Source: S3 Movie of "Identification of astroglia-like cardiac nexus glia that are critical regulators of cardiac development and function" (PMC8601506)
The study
The authors look at gfap-expressing cells in the heart, mainly in zebrafish, and use a mutant, drugs and cell ablation to ask what these cells do. metrn encodes Meteorin, a protein already linked to astrocyte differentiation.

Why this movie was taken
It is one of a set of heart recordings compared between wild-type, metrn+/- and metrn-/- siblings; this one is a metrn-/- larva. The mutation is a 4-bp CRISPR deletion predicted to truncate the protein to 38 of 303 amino acids. By the methods, larvae were filmed at 6 days postfertilization, without anaesthetic, ventrally mounted in agar with the heart flat against the glass. Single grey bright-field view on a spinning disc microscope; no fluorescent marker is shown. Captured at 30 frames per second; recordings are described as 1 min long, but this file has 3612 frames with only about 352 distinct, so real timing is uncertain. No clock, scale bar or labels in the two frames seen; the chambers are not marked.

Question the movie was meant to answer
How does the heart of a metrn-/- larva beat, in rate and in rhythm?

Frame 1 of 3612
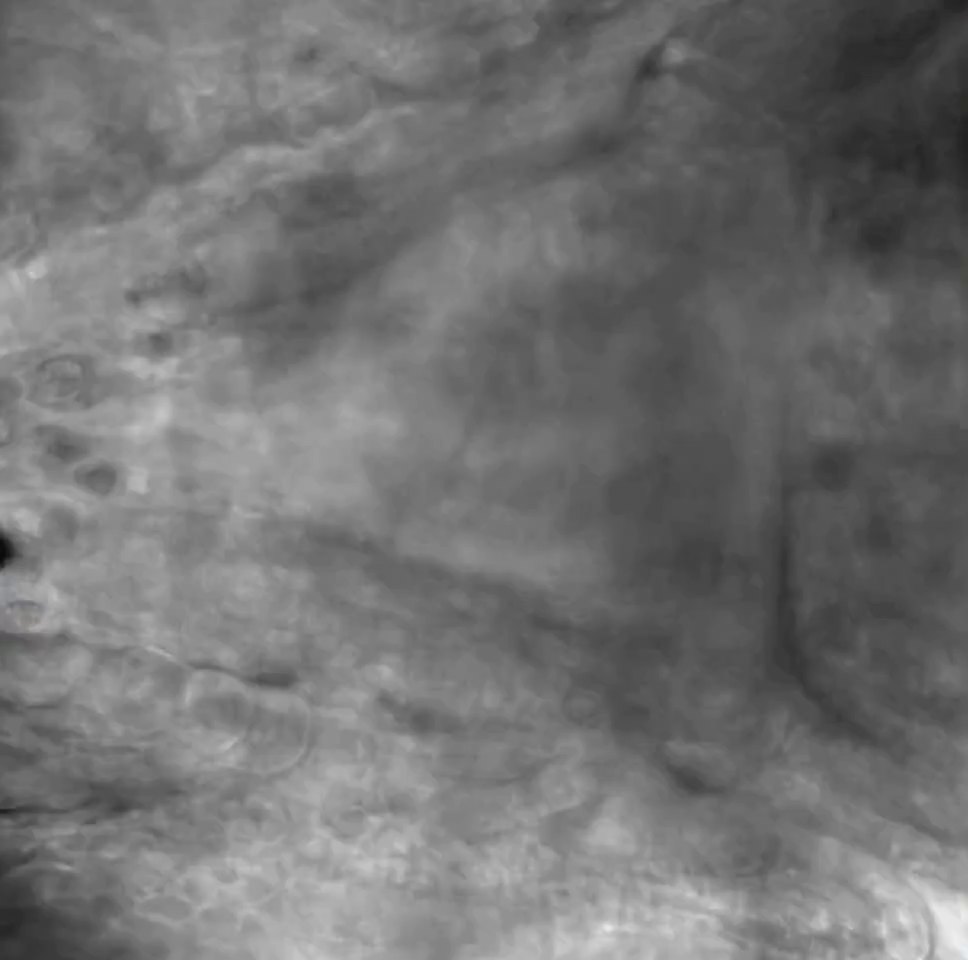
The larval zebrafish heart is a two-chambered pump. Blood enters the atrium from the sinus venosus, crosses the atrioventricular valve into the ventricle and leaves through the bulbus arteriosus toward the gills. Pacemaker cardiomyocytes where the sinus venosus meets the atrium fire spontaneously. Their depolarisation spreads from cell to cell through gap junctions, slows at the atrioventricular canal, then triggers the ventricle. In other work, autonomic nerves adjust this intrinsic rate, and glia are candidates to influence those nerves. This larva lacks functional Meteorin, if the truncation acts as predicted, so its beat tests whether a factor tied to astrocyte differentiation, and perhaps the gfap-expressing cells of the heart, helps set rate and rhythm.

At this instant the heart probably occupies the broad, darker, soft-edged region in the middle, bounded by oblique tissue bands and a sharp curved edge that may be a chamber or pericardial wall. The surrounding tissue is in better focus, including large rounded cells pressed together that could be cartilage or skin. With only unlabelled bright-field contrast, atrium and ventricle cannot be told apart with confidence. One still cannot show whether the myocardium is contracting or relaxing, so rate and rhythm await repeated wall movements.

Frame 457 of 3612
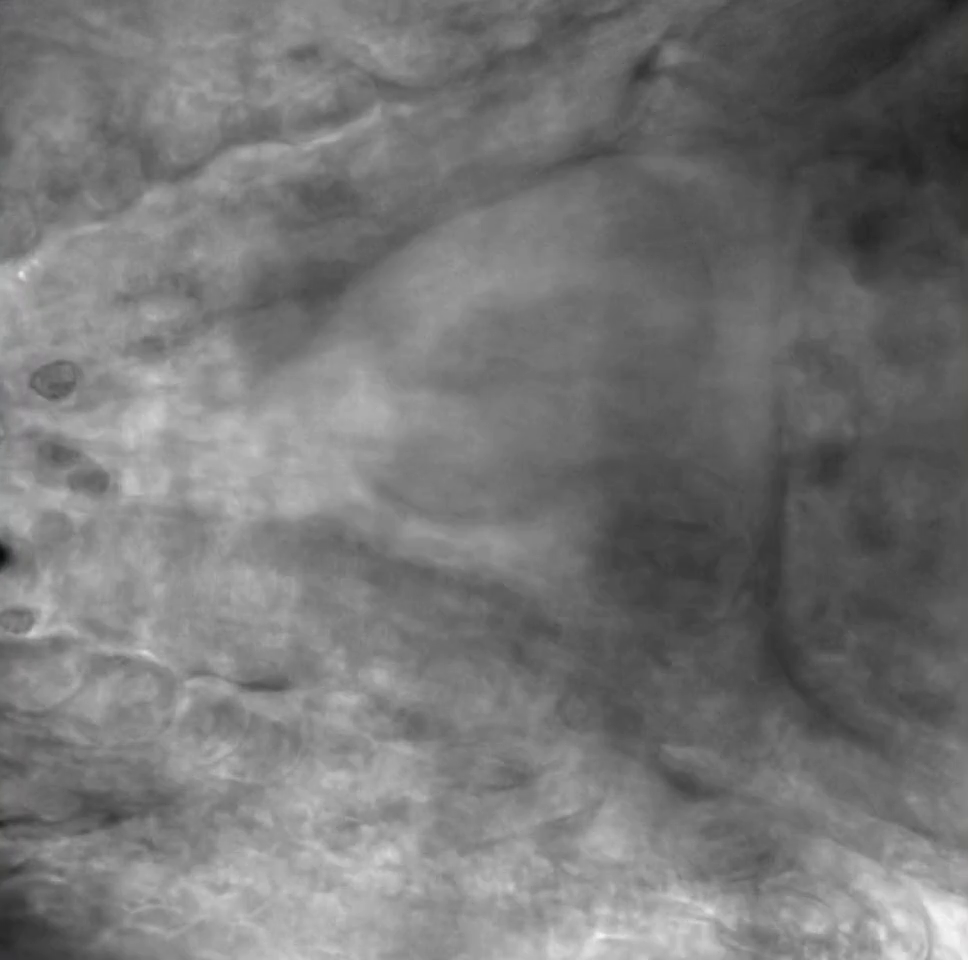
The heart is beating: a rounded chamber wall, hard to trace in the previous frame, is now a smooth curved outline inside the pericardial space. That outline sharpened and faded repeatedly over the interval, as expected if myocardium is sampled at different points of its cycle. In each beat, depolarised cardiomyocytes admit calcium through L-type channels, which lets myosin pull on actin and squeeze blood out. Calcium removal then relaxes the wall so the chamber refills. This crisp outline may be a brief pause near full filling or full contraction, but the phase and the chamber's identity remain uncertain.

The neighbouring cells also shifted and blurred, then largely returned, so the unanaesthetised larva probably moved or focus drifted; that is not a cardiac event. The sharp curved edge shifts less than the chamber, which favours pericardial or body wall over myocardium.

The heart switches between its pale and dark states at almost every distinct image, close to 0.46 cycles per image. If the recording lasted one minute, that is about 2.7 beats per second, or 3.2 on the other reading that such coarse sampling allows. Apart from the brief body movements, the alternation is steady, so the beat looks regular.

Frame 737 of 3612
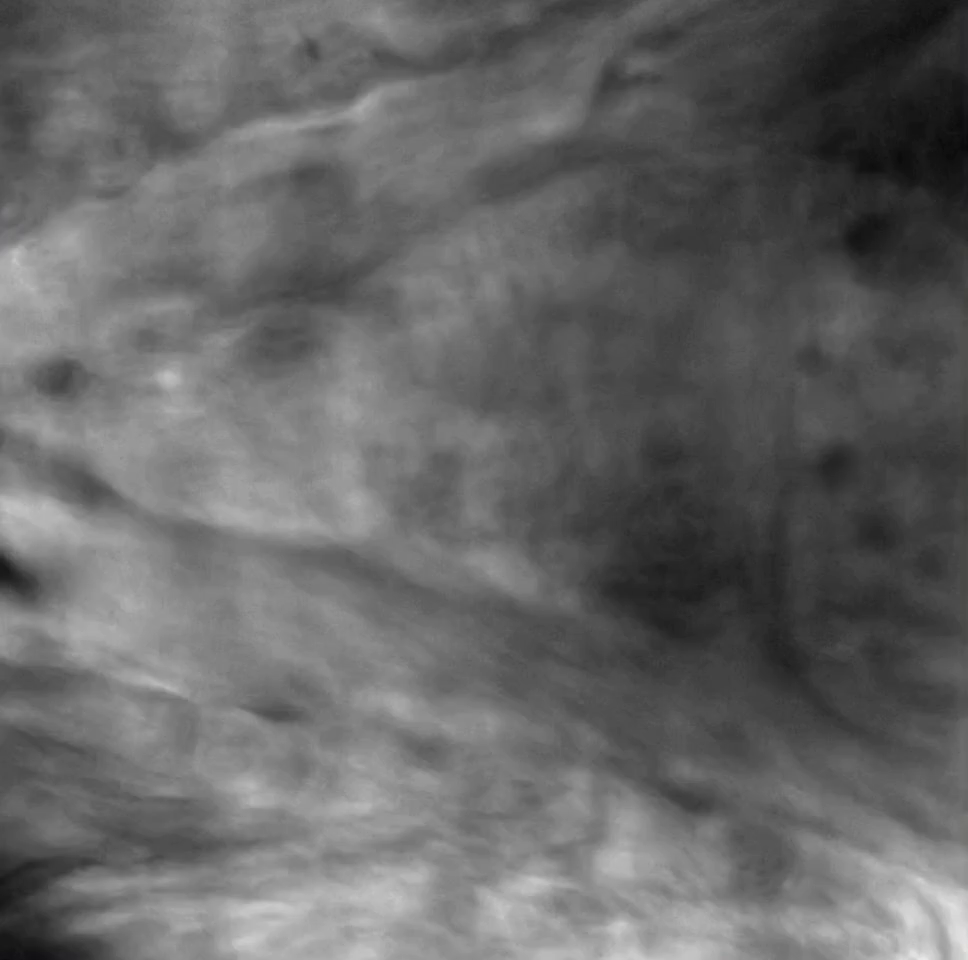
The chamber kept filling and emptying until the larva itself moved. While the surrounding tissue held still, the pale gap between the chamber's lower wall and the neighbouring tissue nearly closed as the chamber bulged, then reopened as the wall drew inward. This fits myocardium swelling with blood and then contracting within its pericardial space. The crisp outline in the previous frame was therefore probably not full filling, because the chamber looked larger soon afterwards.

In the current frame, the tissue bands beside the heart have slid and lost their cellular detail, while the sharp curved edge across the heart has hardly moved. Such uneven displacement favours tissue movement over simple focus drift. Skeletal muscle probably caused it, perhaps through a jaw or gill-arch movement in this unanaesthetised larva. The chamber outline is now lost, but displacement and defocus could hide it, so this is not evidence of a missed beat. Up to the movement, the filled and emptied states alternated at about 0.46 cycles per distinct image with no gap, so the pacemaker was firing regularly, near 2.7 beats per second if the recording lasted one minute.

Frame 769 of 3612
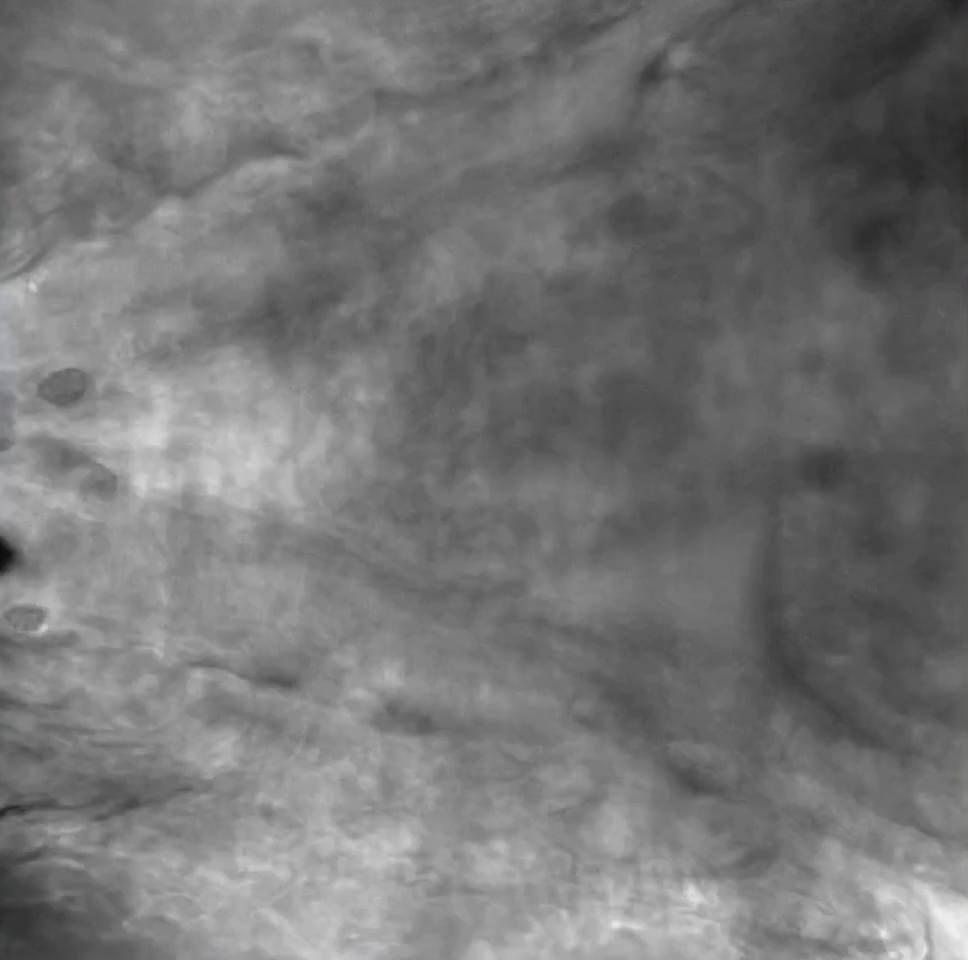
The heart kept cycling between filled and emptied states while the larva settled from its movement. A dark, rounded mass first sat beside a pale space at the sharp curved edge; the mass then paled and drew in while the space darkened; in the current frame the mass is dark again and the space is pale. One chamber therefore seems to be full while the region next to it is empty, and the two then swap, as expected if blood passes between an adjoining atrium and ventricle. The loss of outline I noted in the previous frame probably reflected blurring by the movement.

The neighbouring tissue has regained detail, with oval, probably cellular profiles now sharp, so a different depth is in focus. The fine texture over the heart could be overlying skin as easily as myocardium or blood cells.

Only three new images of the heart fall in this interval, but they alternate as before, so the body movement did not visibly slow or stop the beat. They are too few to measure a rate.

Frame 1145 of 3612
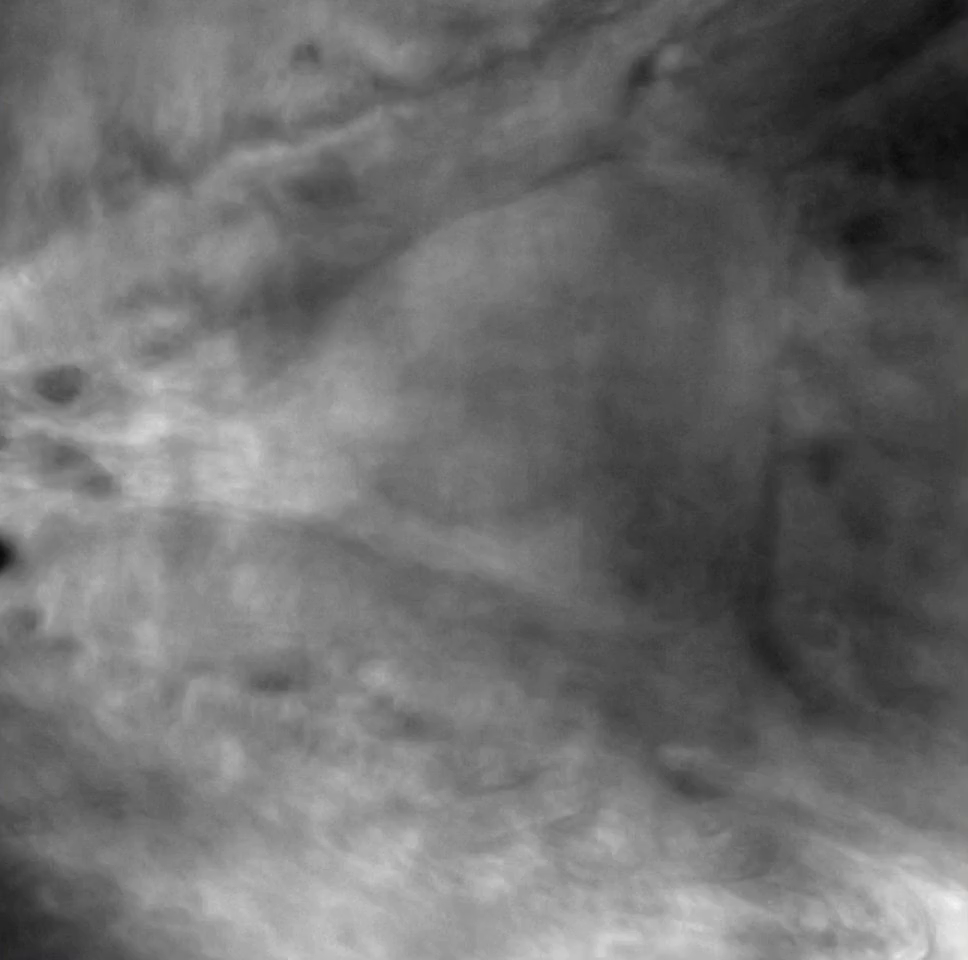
The heart now looks like two chambers exchanging blood. When the region beside the sharp curved edge is pale and empty, as in the previous frame, the rounded, textured mass spreads and fills the space along its lower wall. When that region turns dark, as now, the rounded chamber is drawn in and a pale crescent opens beneath it. This opposition fits atrium and ventricle filling in turn, with the dark area probably blood that absorbs and scatters light.

If the tapering end of the heart leads to the bulbus, the rounded chamber is probably the ventricle and the dark one the filling atrium, but no valve is visible to confirm it.

For most of the interval the two chambers swapped regularly, close to 0.455 cycles per distinct image, which is about 2.7 beats per second if the recording lasted one minute. No dropped beat or pause appears in that stretch. In the last few images the tissue beside the heart lurched and blurred, so the larva probably moved, and the beat is harder to follow there.

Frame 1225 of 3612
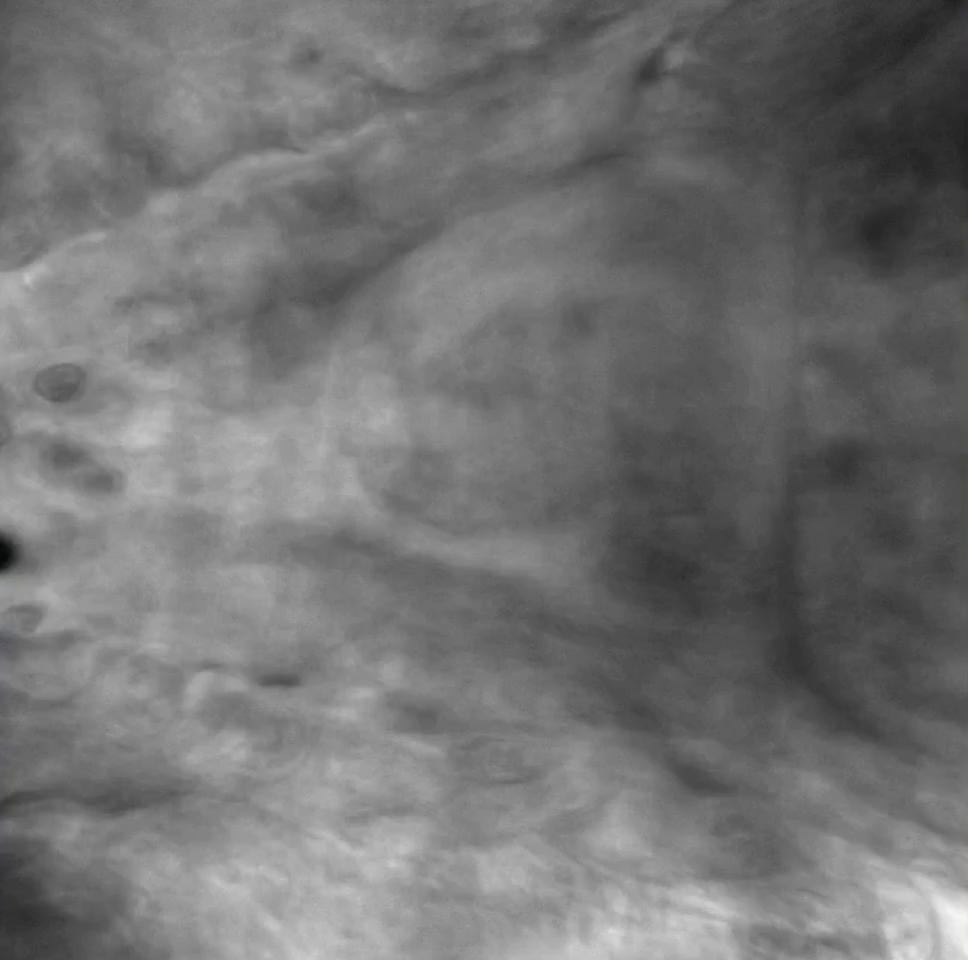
The heart has slowed. After the body movement, the probable ventricle no longer swaps state at nearly every image: it darkens over several successive images, the lower atrium then pales, and only afterwards does the ventricle empty. Ejections now fall about three to four distinct images apart instead of about 2.2. In the current frame the ventricle has just ejected again. The pacemaker is therefore probably firing later, leaving a longer diastole; the movement may have triggered this, but timing alone cannot show it.

Slower filling lets the wall be told from its contents. A dark core sits inside a paler, textured rim, which fits blood pooled in a lumen surrounded by myocardium. Now the core has paled, the rim looks broad and smooth, and the pale crescent beneath has reopened, as expected when contracting cardiomyocytes thicken the wall and expel blood. That thick rim strengthens the case for the ventricle, since in other larvae its wall is thicker than the atrium's and is trabeculated by this age.

Fine streaks appear at its tapering end only in some spread states. They could be outflow-tract wall or stretched pericardium. The sharp curved edge has shifted with the tissue beyond it, again favouring pericardial or body wall.

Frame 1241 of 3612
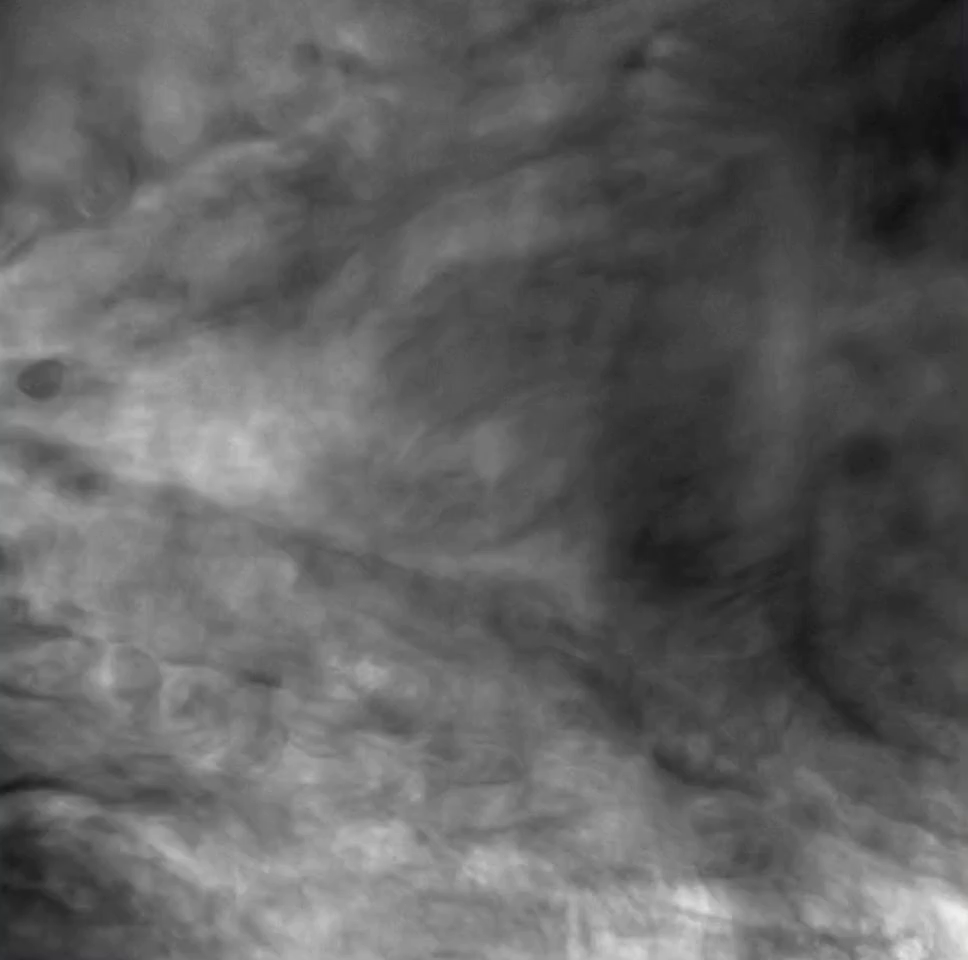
The larva moved again, so this interval mixes a body movement with the heartbeat. Cells and tissue bands on both sides of the heart have slid by different amounts, and rounded cells that were blurred now show outlines. This fits skeletal muscle, perhaps of the jaw or gill arches, tugging on the tissue and bringing another depth into focus.

Within the heart, the probable ventricle has regained a dark core inside its paler rim, as expected if blood has re-entered the lumen just after ejection. Its smooth outer wall toward the tapering end has disappeared, however, and a depth change could also darken the core. Fine oblique streaks inside it might be trabeculae or moving blood, but overlying tissue is equally possible.

The adjacent probable atrium is dark too. Both chambers dark soon after an ejection fits early diastole, when the atrium is full, the atrioventricular valve is open and the ventricle fills passively before the atrium contracts. The interval adds only one new image of the heart, so by itself it cannot time the beat.

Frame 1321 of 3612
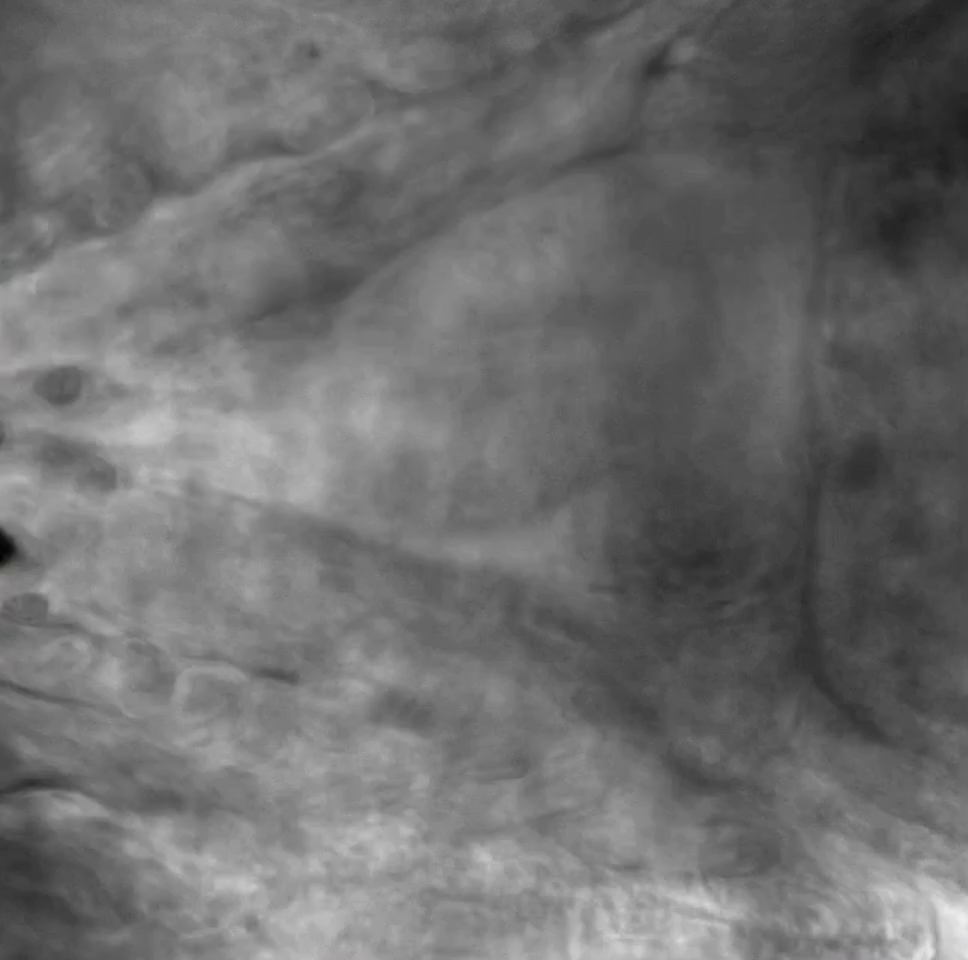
The heart paused in diastole and then completed two beats. For about four successive images the probable ventricle only grew darker while the atrium beside it stayed dark and full, with no sign of either contracting. The lower atrium then paled, and in the next image the ventricle was pale, drawn in and above an open crescent. A second, quicker cycle followed, and the ventricle has just ejected again, with the lower atrium dark. The first ejection came about six distinct images after the previous one, roughly one second if the recording lasted one minute; the second came about three images later.

Since the atrium did not empty during the pause, the delay probably lies in the pacemaker or its drive rather than in conduction to the ventricle: with atrioventricular block the atrium should keep contracting.

A coarse grain covered the heart during the pause and vanished when it beat. Blood cells or trabeculated myocardium would sharpen in this way when the wall is nearly still. The thin arc inside the sharp curved edge may be the outline of the distended heart. In other work, head-fixed larvae slow their heart while freezing [PMC12002292]; a vagal slowing is possible here, but nothing in the movie reports nerve activity.

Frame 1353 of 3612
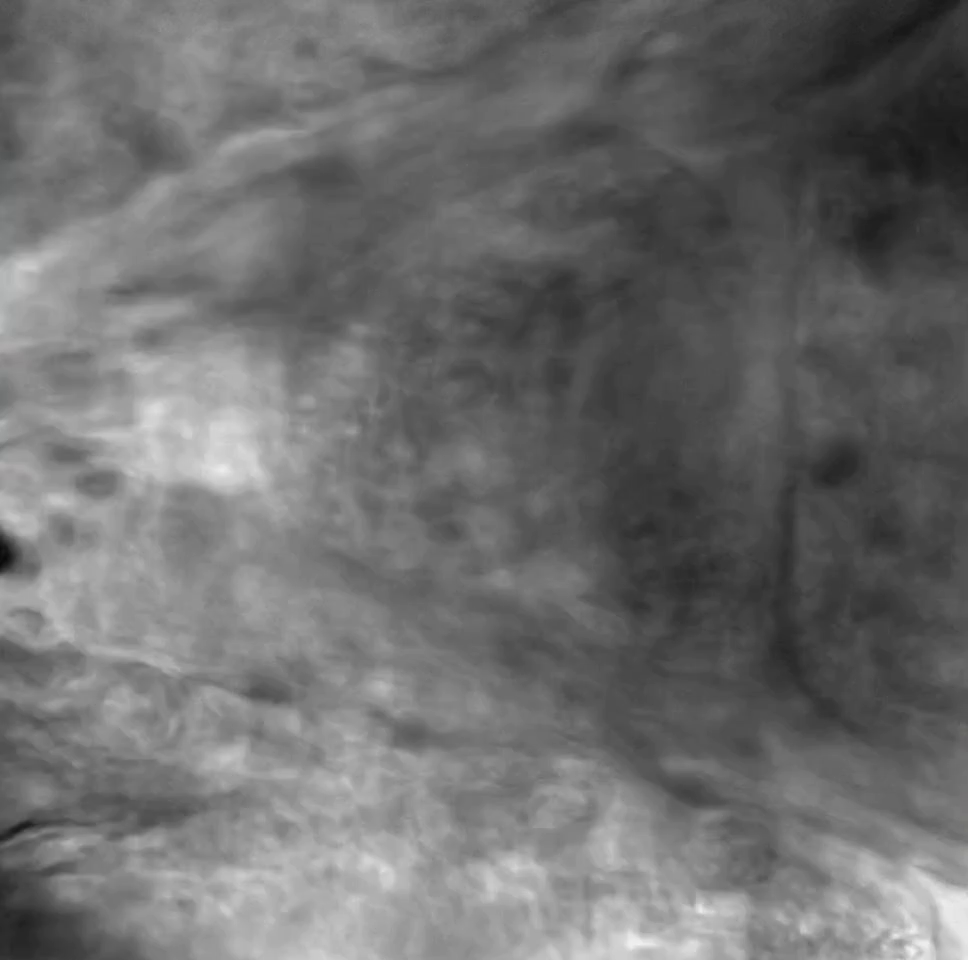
The probable ventricle refills slowly in a long diastole, and then the larva moves. The chamber starts smooth and pale. Over the next three successive images it turns darker and mottled, a little more each time, and the pale crescent beneath it narrows. Relaxed myocardium taking in blood would do this. The atrium stays dark throughout, so it has not contracted, and venous return is probably keeping it full while blood runs on into the ventricle. At the earlier, faster beat the ventricle would already have ejected again by now. The mottling could be blood cells in the lumen or trabeculae spread apart by filling, but neighbouring cells also sharpen slightly, so a small depth change may add to it.

A curved wall reappears inside the sharp edge with a pale gap between them. Because the atrium is not emptying, this arc is more likely the outline of the whole heart than atrial wall drawing inward.

In the current frame, the sharp edge and a dark spot beyond it have slid together toward the heart's tapering end, strengthening the pericardial or body-wall reading. Skeletal muscle probably caused this, coming late in a pause that was already under way.

